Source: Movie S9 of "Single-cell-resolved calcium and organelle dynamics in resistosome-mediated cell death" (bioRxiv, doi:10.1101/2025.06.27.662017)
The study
The authors use a copper-inducible system in Nicotiana benthamiana leaves to switch on a pathogen effector (AVRblb2), which is sensed by the receptor Rpi-blb2 and activates the helper immune receptor NRC4. They then film calcium, organelles, cytoskeleton and membranes in living leaf cells.

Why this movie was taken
It is the mitochondrial part of the organelle survey. Leaf cells transiently express proATPsyn-RFP (mitochondrial matrix marker) and NRC4-GFP; the exact construct mix and plant genotype are not stated for this movie, but are presumably as in the companion experiments (Rpi-blb2, inducible AVRblb2, copper-responsive activator). Copper is applied about 2 days after infiltration, before confocal imaging. Three panels, left to right: proATPsyn-RFP (magenta), NRC4-GFP (yellow), merge. The printed clock (h:min:s) runs from -00:10:05 to 00:06:00, about 6.4 s per frame over 151 frames; zero is a reference point the authors set from the NRC4-GFP channel, not the time of copper addition. Scale bar 20 µm.

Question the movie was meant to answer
Do the movement and shape of mitochondria change after NRC4 is activated, and if so when relative to any change in the NRC4-GFP signal?

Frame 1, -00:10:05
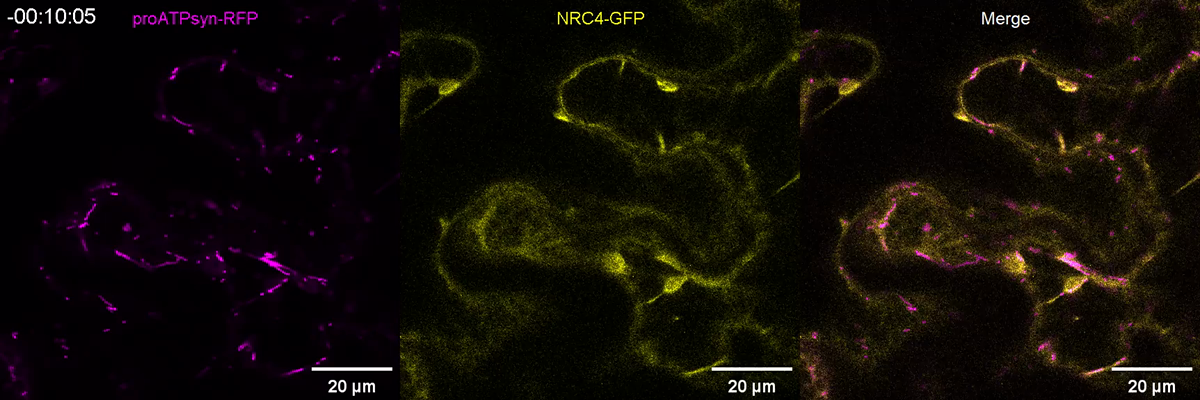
These are leaf epidermal pavement cells, whose large vacuoles press the living cytoplasm into a thin layer against the lobed walls. NRC4-GFP outlines that layer, fills thicker pockets of cytoplasm and marks strands that reach into or across the dark vacuoles. In healthy plant cells, myosin motors on actin carry mitochondria through these lanes, while fusion and fission set their length. NRC4 is a helper receptor: once Rpi-blb2 senses AVRblb2, it is known to assemble into a resistosome, thought to admit calcium at the plasma membrane and lead to cell death. The experiment asks whether mitochondria stall or change shape as this happens, and whether that comes before or after the NRC4 signal changes.

At this point the cells look structurally intact. NRC4 is mostly diffuse and excluded from the vacuoles, with no obvious puncta, so the tonoplasts are probably holding. Mitochondria, marked by matrix proATPsyn-RFP, are separate dots and short rods, plus longer threads lined up along the cortex and strands, as expected if they follow actin tracks. The longest threads could be single elongated mitochondria, files of several, or organelles moving during the scan. One frame cannot show motility, and copper may already have started induction, so this is a baseline for the movie rather than a proven resting state.

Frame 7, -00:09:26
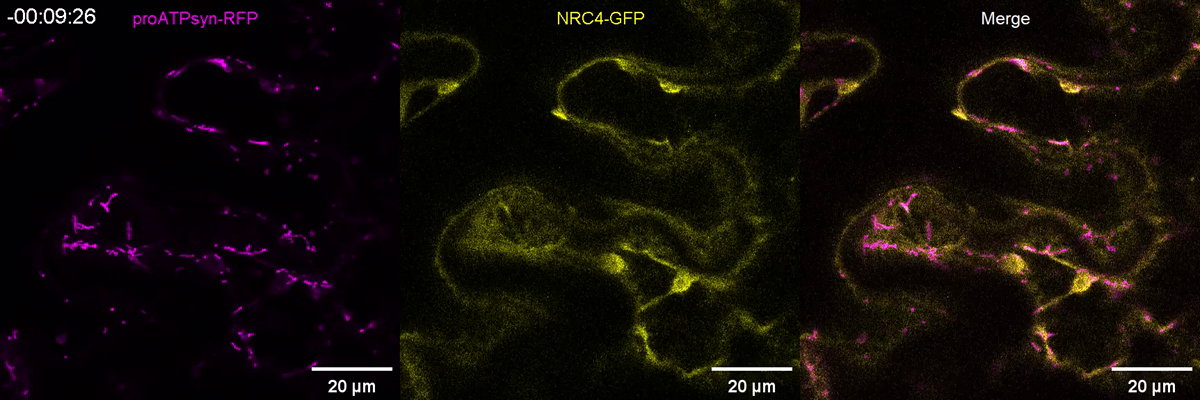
Mitochondrial transport is running, so the actin-myosin system and its ATP supply still work about nine and a half minutes before the reference point. Within 40 s the proATPsyn-RFP pattern has largely rearranged. Mitochondria load onto the cytoplasmic strand below the right-hand rounded pocket around -9:52 to -9:46 and have mostly left it by -9:26, while others build up along the lower edge of the rounded lobe. Not all of them travel: one rod inside that lobe stays nearly in place from -9:58 onward, probably tethered or off an active track. Such stop-and-go behaviour is normal in healthy plant cells.

The long thread along the lobe's lower edge is gone by -9:52, and crowded, branched-looking groups appear there later. Organelles entering or leaving the focal plane and overlapping could explain both, so this is not evidence of fission or fusion.

The strands marked by NRC4-GFP also shift and lengthen, but NRC4 remains diffuse and excluded from vacuoles, without clear new puncta. Any activation under way has not yet visibly halted traffic.

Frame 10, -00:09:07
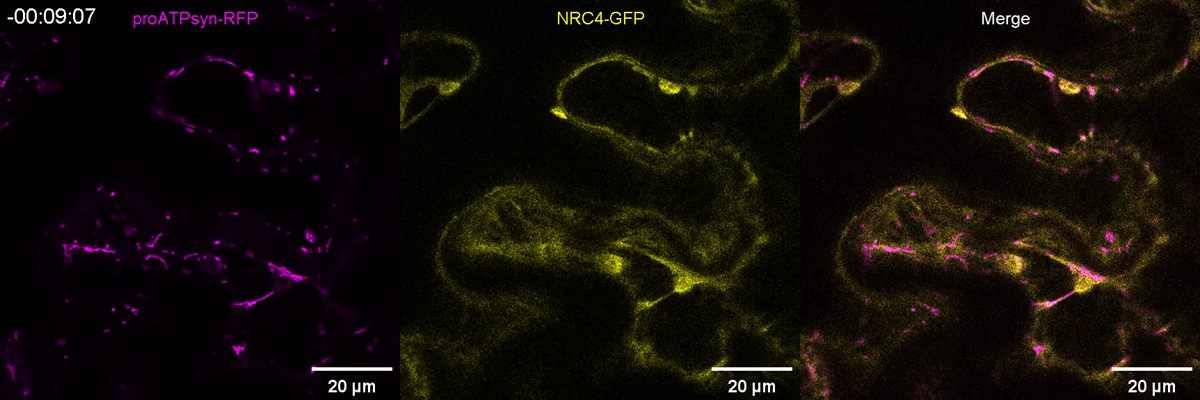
Mitochondrial traffic is still brisk, so actin-myosin transport has not visibly failed by -9:07. The strand below the right-hand rounded pocket, nearly empty at -9:26, takes on mitochondria from -9:13 and carries a near-continuous file by -9:07. This second loading shows that the lane stayed usable. In the left lobe, a thin mitochondrion lines up with a straight NRC4-marked strand at -9:20 and is gone one frame later, while the branched-looking groups disperse. That supports overlapping organelles on tracks over a fixed branched network. The rod that had stayed put holds until -9:20, then shifts and blurs, so its tether was probably temporary or it left focus.

A few small NRC4-GFP spots appear by the lower rim of the upper lobe at -9:07. A moving strand was at that rim at -9:20, so they are probably cytoplasm cut in cross-section; whether they persist will tell. NRC4 otherwise remains diffuse, with vacuoles clear.

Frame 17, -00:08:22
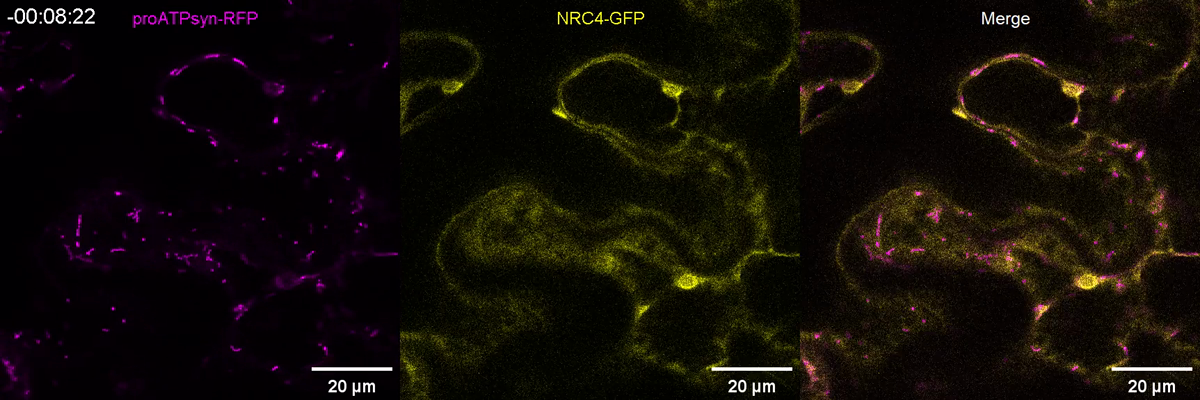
The cytoplasm is remodelling its transvacuolar strands while mitochondrial traffic continues, so actin-myosin transport still looks intact. In the upper lobe, the spots on the rim at -9:07 become part of a mitochondria-carrying strand across the vacuole by -9:01. This supports reading them as cytoplasm in cross-section, not NRC4 puncta. Mitochondria then gather at its lower end, and the strand bends and is re-formed as a curve by -8:22.

The strand below the right-hand rounded pocket is still loaded at -8:54, empties by -8:48 and is mostly gone by -8:35, as another strand comes into view on the pocket's far side. Strands probably slid or were rebuilt, though some may simply have left the focal plane.

In the left lobe, mitochondria converge into a branched clump at -8:48 and spread out again within about 13 s, probably a brief pile-up where tracks meet and not lasting aggregation. Individual rods and threads persist, with no general rounding. NRC4 stays diffuse; the pocket's brighter rim at -8:22 probably reflects cytoplasm around an organelle.

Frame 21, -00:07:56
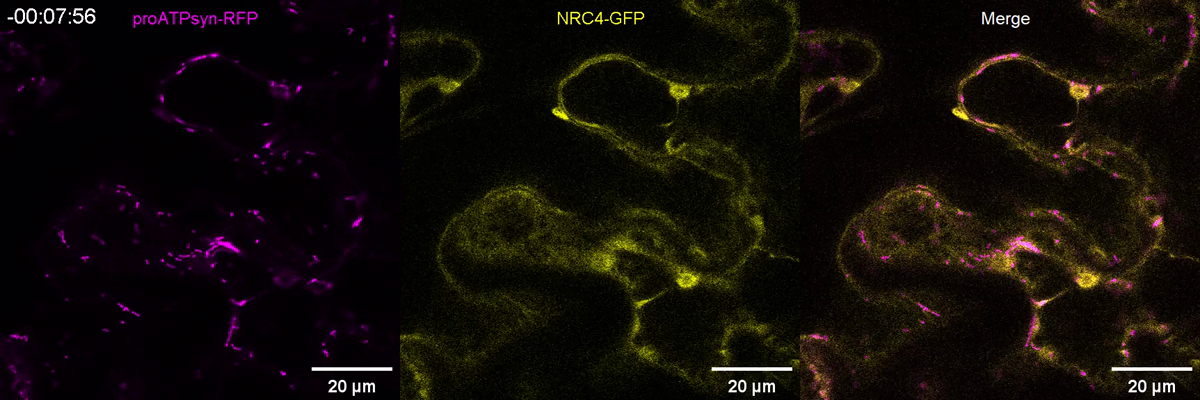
The cells are sending a local stream of cytoplasm, dense with mitochondria, through a strand between the left lobe and the right-hand rounded pocket. A thin mitochondrial thread lies on this strand at -8:16, and by -8:09 it is a thick bundle. NRC4 brightens along the same stretch, so this is probably extra cytoplasm and not NRC4 recruited to mitochondria. By -7:56 the link to the pocket has faded, but a bent, frayed bundle remains. That is longer than the earlier pile-up lasted, yet mitochondria elsewhere still rearrange between frames, so it is a local slowdown at most.

The cell also rebuilds its lanes: the strand below the pocket, gone at -8:35, is back by -8:09, and a file of mitochondria lines the neighbouring rim by -7:56. In the upper lobe, the curved strand straightens, then shows a gap, having either broken or left focus.

The mitochondria remain rods and threads, and NRC4 remains diffuse, with no sign yet of general arrest.

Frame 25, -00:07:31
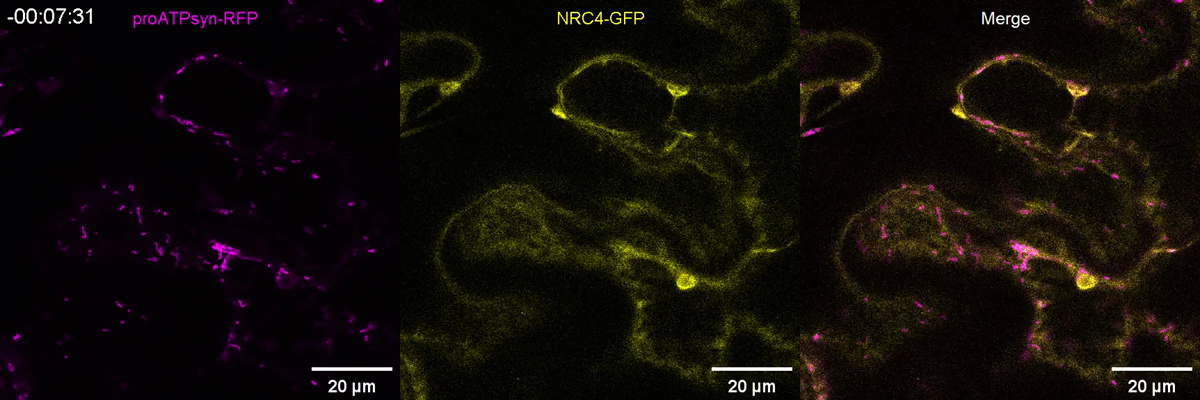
The cell clears one mitochondrial pile-up and forms another nearby, so transport is still working. The bent bundle between the left lobe and the right-hand pocket breaks into separate mitochondria by -7:50. By -7:43 a file of them lines the NRC4-marked lane to the small, bright-rimmed round body. That supports the earlier reading of a local slowdown. The lane then thins, and by -7:37 mitochondria gather where it meets a descending side branch, leaving a T-shaped clump at -7:31. They are probably queuing at a junction of actin tracks; overlap makes fusion impossible to judge.

The round body stays put while mitochondria pass, as an anchored plastid wrapped in cytoplasm might. NRC4 around it needs no recruitment to explain it.

Transvacuolar strands still turn over: the one below the pocket is lost by -7:50, while the gapped upper-lobe strand is continuous again. Mitochondria elsewhere remain rods and short threads, and NRC4 remains mostly diffuse, so neither marker yet shows a cell-wide response.

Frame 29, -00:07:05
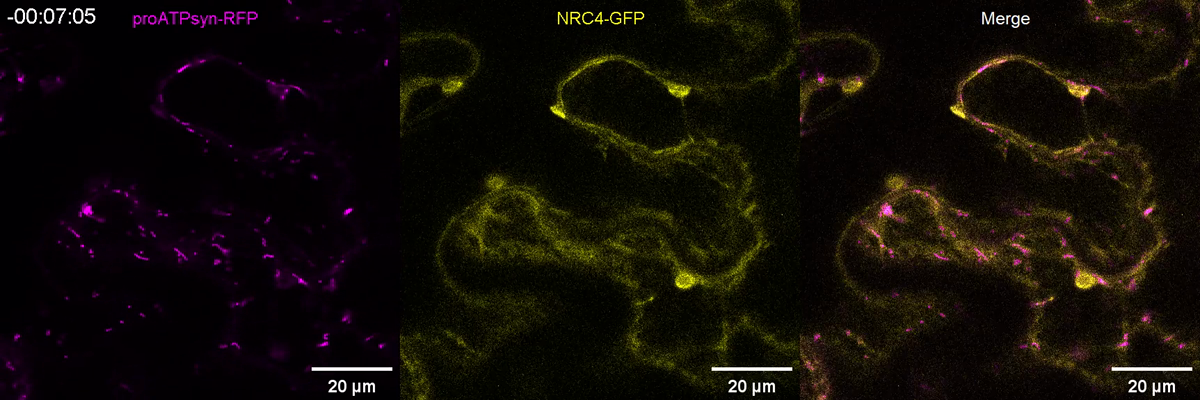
The cells are still transporting mitochondria: the T-shaped clump loosens by -7:24 and is separate rods by -7:11, which supports a temporary queue rather than lasting aggregation. The NRC4-marked lane leading from it to the small round body fades as it empties. Below, mitochondria gather along the neighbouring rim at -7:24, spread into a file at -7:18 and largely clear by -7:11.

A new cluster forms in the upper left lobe, starting as a few mitochondria at -7:18 and becoming compact by -7:05; it could be another pile-up or the start of a new stream. Nearby, a rod at the lobe's lower edge barely moves while others rearrange, so motility remains uneven.

A round body about 5 µm across, diffusely filled with NRC4-GFP, appears at the lobe's outer margin by -7:24 and persists. It could be a cytoplasm-wrapped plastid or a cytoplasmic pocket entering focus; its size and smooth fill argue against a small NRC4 punctum. The NRC4 arc beneath it sharpens by -7:05, probably as cytoplasm redistributes or focus shifts slightly. Rods persist without general rounding.

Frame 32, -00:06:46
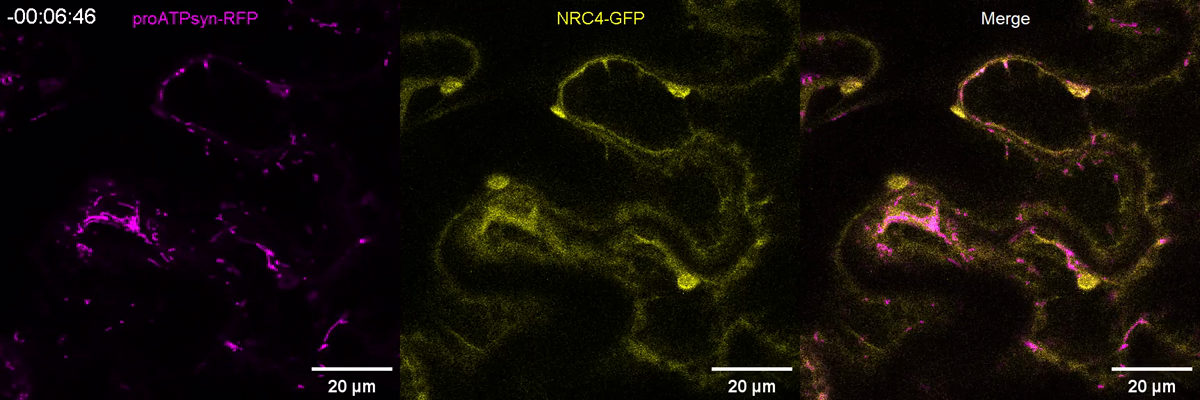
The left-lobe cell is channelling a larger stream of mitochondria and cytoplasm along a strand. The compact cluster of -7:05 enlarges at -6:58, branches by -6:52 and becomes an arched bundle about 15 µm long by -6:46. Its densest part now lies about 11 µm closer to the lobe's neck, a shift compatible with myosin-driven streaming, though new arrivals from outside the focal plane could contribute. The cluster therefore looks like the start of this stream. NRC4-GFP strengthens along the same arch, as expected if cytoplasm gathers there, so recruitment to mitochondria is not needed.

The lane to the bright-rimmed round body also returns: its NRC4-marked cytoplasm sharpens by -6:52, while mitochondria gather beside the body, then fill much of the lane by -6:46. The body stays put, supporting anchorage.

Separate rods and threads remain around both bundles. Crowding hides any fusion, but traffic has not arrested, and NRC4 shows no cell-wide change.

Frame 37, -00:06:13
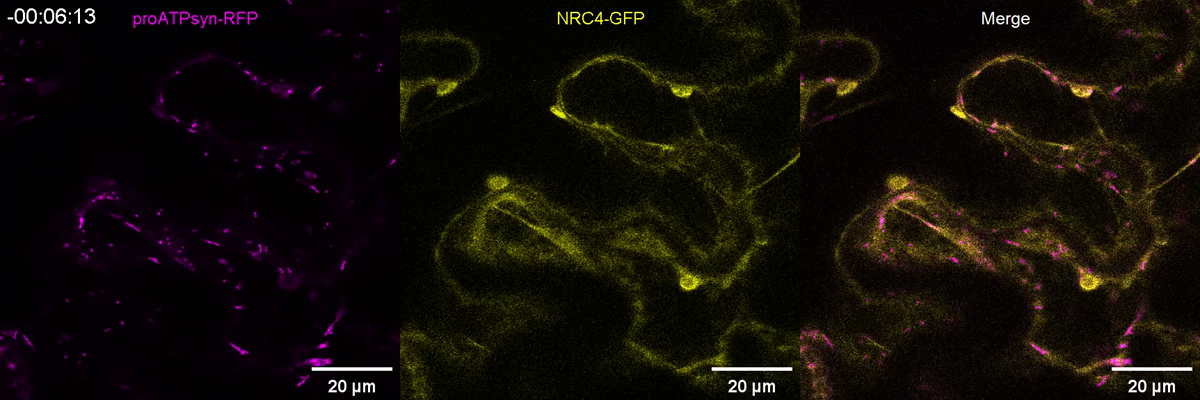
The left-lobe cell disperses its mitochondrial stream within about 20 s, so myosin-driven transport still looks effective. By -6:39 the arched bundle has separated into a group at the lobe's outer margin and a denser one extending toward the neck. If these are the same mitochondria, the latter moved roughly 10 µm in one frame, a speed within the usual range of plant streaming. Both groups loosen into rods by -6:33 and thin out by -6:26, some perhaps leaving focus. Their separation into individual organelles argues against lasting fusion or aggregation.

The cytoplasm is rebuilt as the stream passes. Branched NRC4-marked strands meet at a junction at -6:26, and by -6:20 one straight strand spans the lobe, carrying mitochondria. Tension along actin bundles probably pulled strands straight or merged them. Another straight strand appears near the right-hand cells and strengthens by -6:13, while the upper lobe's lower rim sends out a thin one. The vacuoles remain clear, and NRC4 shows no cell-wide redistribution.

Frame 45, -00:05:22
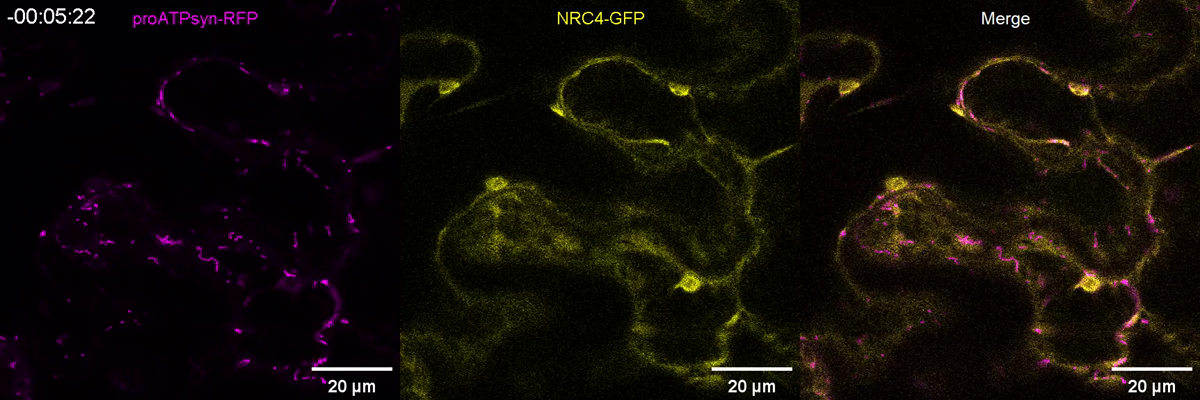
The cells keep rebuilding their transport lanes, and mitochondrial traffic continues past five and a half minutes before the reference point. The straight strand across the left lobe shifts, then gives way by -5:54 to cytoplasm framing a clear, probably vacuolar, gap. By -5:22 this has become a diffuse layer with scattered mitochondria. In the lobe's neck, a mitochondrial group present at -5:54 persists for about 30 s while its members rearrange, so this looks like a slow junction rather than arrest.

From the pocket's rim, an NRC4-marked strand extends toward the anchored round body from -5:54, nearly reaches it at -5:41, then leaves only a short tail on the body. A cytoplasmic bridge probably formed and broke, unless it left focus. The straight right-hand strand fades and returns with mitochondria by -5:28.

A kinked mitochondrial thread appears near the neck at -5:22. It may be one flexible organelle or several end to end, and separate rods remain common elsewhere. NRC4 stays diffuse, without lasting puncta.

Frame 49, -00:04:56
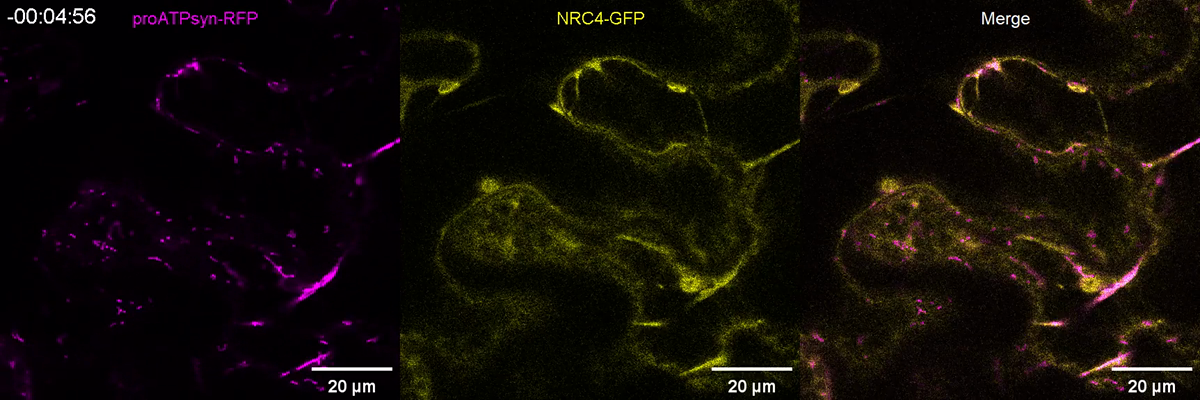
The cells are pooling mitochondria into dense streams while reshaping the cytoplasm that carries them. A mitochondrial clump on the right-hand wall at -5:16 travels about 7 µm toward the straight right-hand strand by -5:03, roughly 0.5 µm/s. It then largely disappears as that strand fills, so it probably moved onto it. Active myosin transport fits this better than passive drift.

Around the rounded pocket, the curved cytoplasmic rim straightens into a diagonal strand from -5:09, probably pulled taut by actin bundles. By -4:56 mitochondria pack about 14 µm of it, passing beside the round body, which stays anchored. A mitochondria-bearing stub on the opposite rim points toward this strand; the two may join out of focus. NRC4 brightens along both, as extra cytoplasm would explain.

The kinked thread breaks into short rods by -5:09, favouring several mitochondria end to end, though fission is possible. Small rods persist elsewhere, and NRC4 remains diffuse: local crowding, not general arrest.

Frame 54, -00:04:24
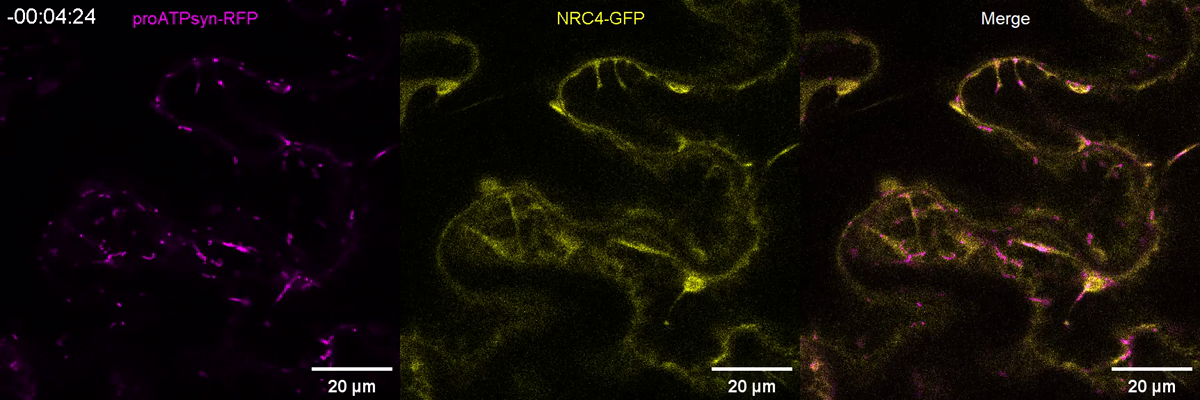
The cells pass their mitochondrial streams along quickly, then thin or cut the strands that carried them. By -4:50 the diagonal strand past the round body spans to the stub on the opposite rim with mitochondria along its length, confirming that the two join. It empties to a thread by -4:37 as mitochondria fill the lane toward the neck, probably some of the same ones. By -4:24 the stub on that rim has gone and the thread ends in a small NRC4-marked bulb, as if the strand had broken there; the bulb has not yet been drawn back toward the round body.

In the upper lobe, a cluster on the upper rim at -4:50 is followed by a faint diagonal smear and a clump on the lower rim at -4:43. If these are the same mitochondria, they covered about 25 µm at roughly 4 µm/s. That is well above the mean of 0.6-1.5 µm/s reported for organelles in N. benthamiana and near the fastest streaming reported in Arabidopsis (PMC4591342). From -4:37 the upper rim bears short, knob-ended strands carrying mitochondria, either growing, retracting or leaving focus.

The round body stays anchored as cytoplasm gathers around it. Mitochondria remain rods, and NRC4 shows no cell-wide change.

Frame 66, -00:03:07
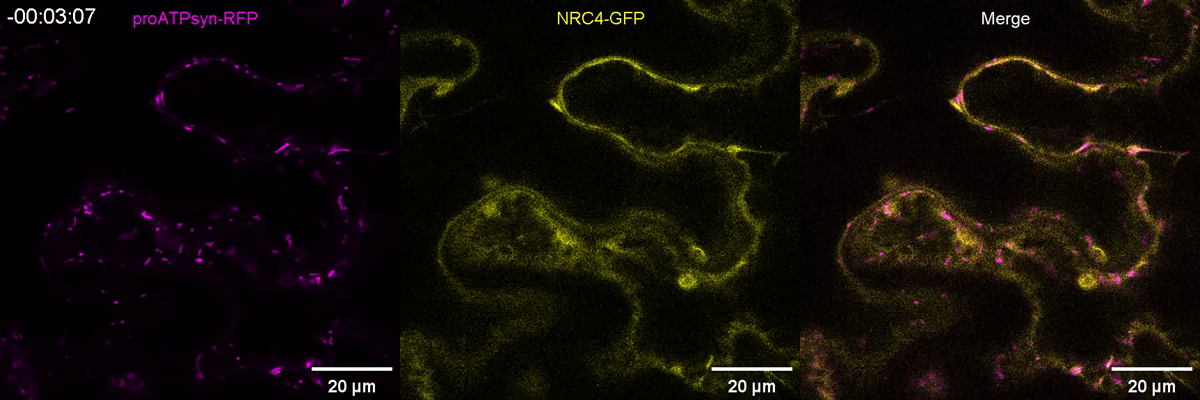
The cells are losing many of their transvacuolar strands, and concentrated mitochondrial streams give way to scattered rods along the cortex. The upper lobe's new strand carries mitochondria at -3:58, then snaps by -3:52, and its stubs shrink into opposite rims by -3:33. The left lobe's strand shortens to a knob-ended thread and disappears by -3:07, while the lane shrinks away from the round body. The thread to the bulb below that body vanishes by -4:05; the bulb, with a mitochondrial signal in it, then shifts away from the body as if loose in the vacuole, and is lost by about -3:45.

As the strands go, NRC4-GFP brightens by about a fifth along the upper lobe's outline, still as a smooth line, while the upper-left cell's outline stays level. Strand cytoplasm draining into the cortex could do this, as could early NRC4 enrichment at the plasma membrane; without a cytosol or membrane marker the two cannot be told apart.

Transport is slowing unevenly. Mitochondria along the upper lobe mostly keep their places from about -3:30, one rod having been parked throughout, while those in the left lobe and neck still rearrange between frames at -3:07. This could be an early actin or motor failure or an ordinary lull.

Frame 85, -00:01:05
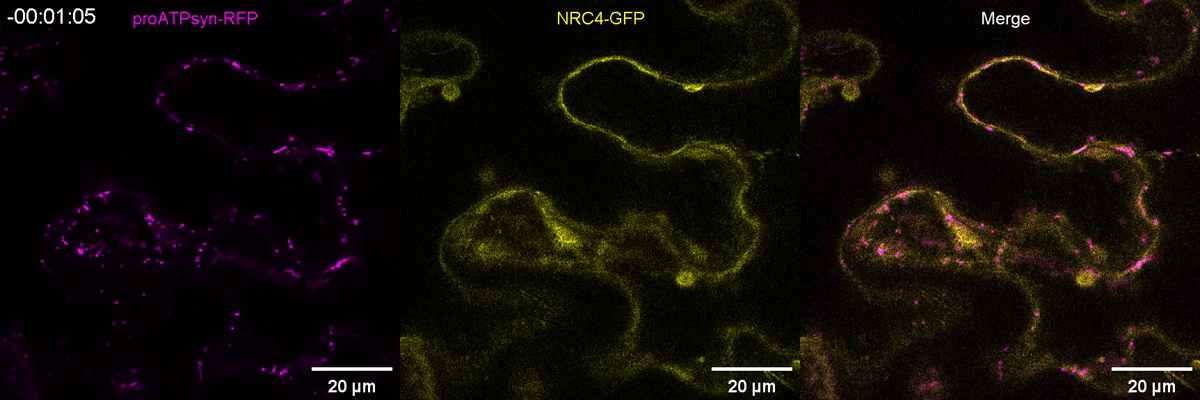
The cells lose long-range mitochondrial transport abruptly. At -3:07 mitochondria still regroup in the left lobe and beside the round body; the upper lobe is still by about -2:54, and by -2:35 mitochondria hold their places everywhere in view. Before, about four in ten had a mitochondrial signal within half a micrometre one frame later, some by chance; afterwards about nine in ten do. The column in the neck, the left-lobe clusters and the long rod on the upper lobe's lower rim all stay put. A stop this sudden and widespread differs from earlier local parking, so the strand loss now looks like the start of arrest.

The right-hand strand breaks into faint remnants by -1:43. NRC4-filled droplets bud from the anchored round body at about -1:56, detach by -1:43, reach the wall below the neck and are gone by -1:05. They drift while mitochondria do not, as loose cytoplasmic drops might. Another rounded body appears beside the upper-left cell.

High calcium inhibits tobacco myosin XI in vitro (PMC3437519), so resistosome-driven calcium entry could stop the motors, though ATP loss is possible. NRC4 keeps its smooth outline, which stands out more against the adjoining cytoplasm, without beads yet. Rods that can be followed begin to shorten, but many remain elongated. Vacuoles still exclude NRC4.

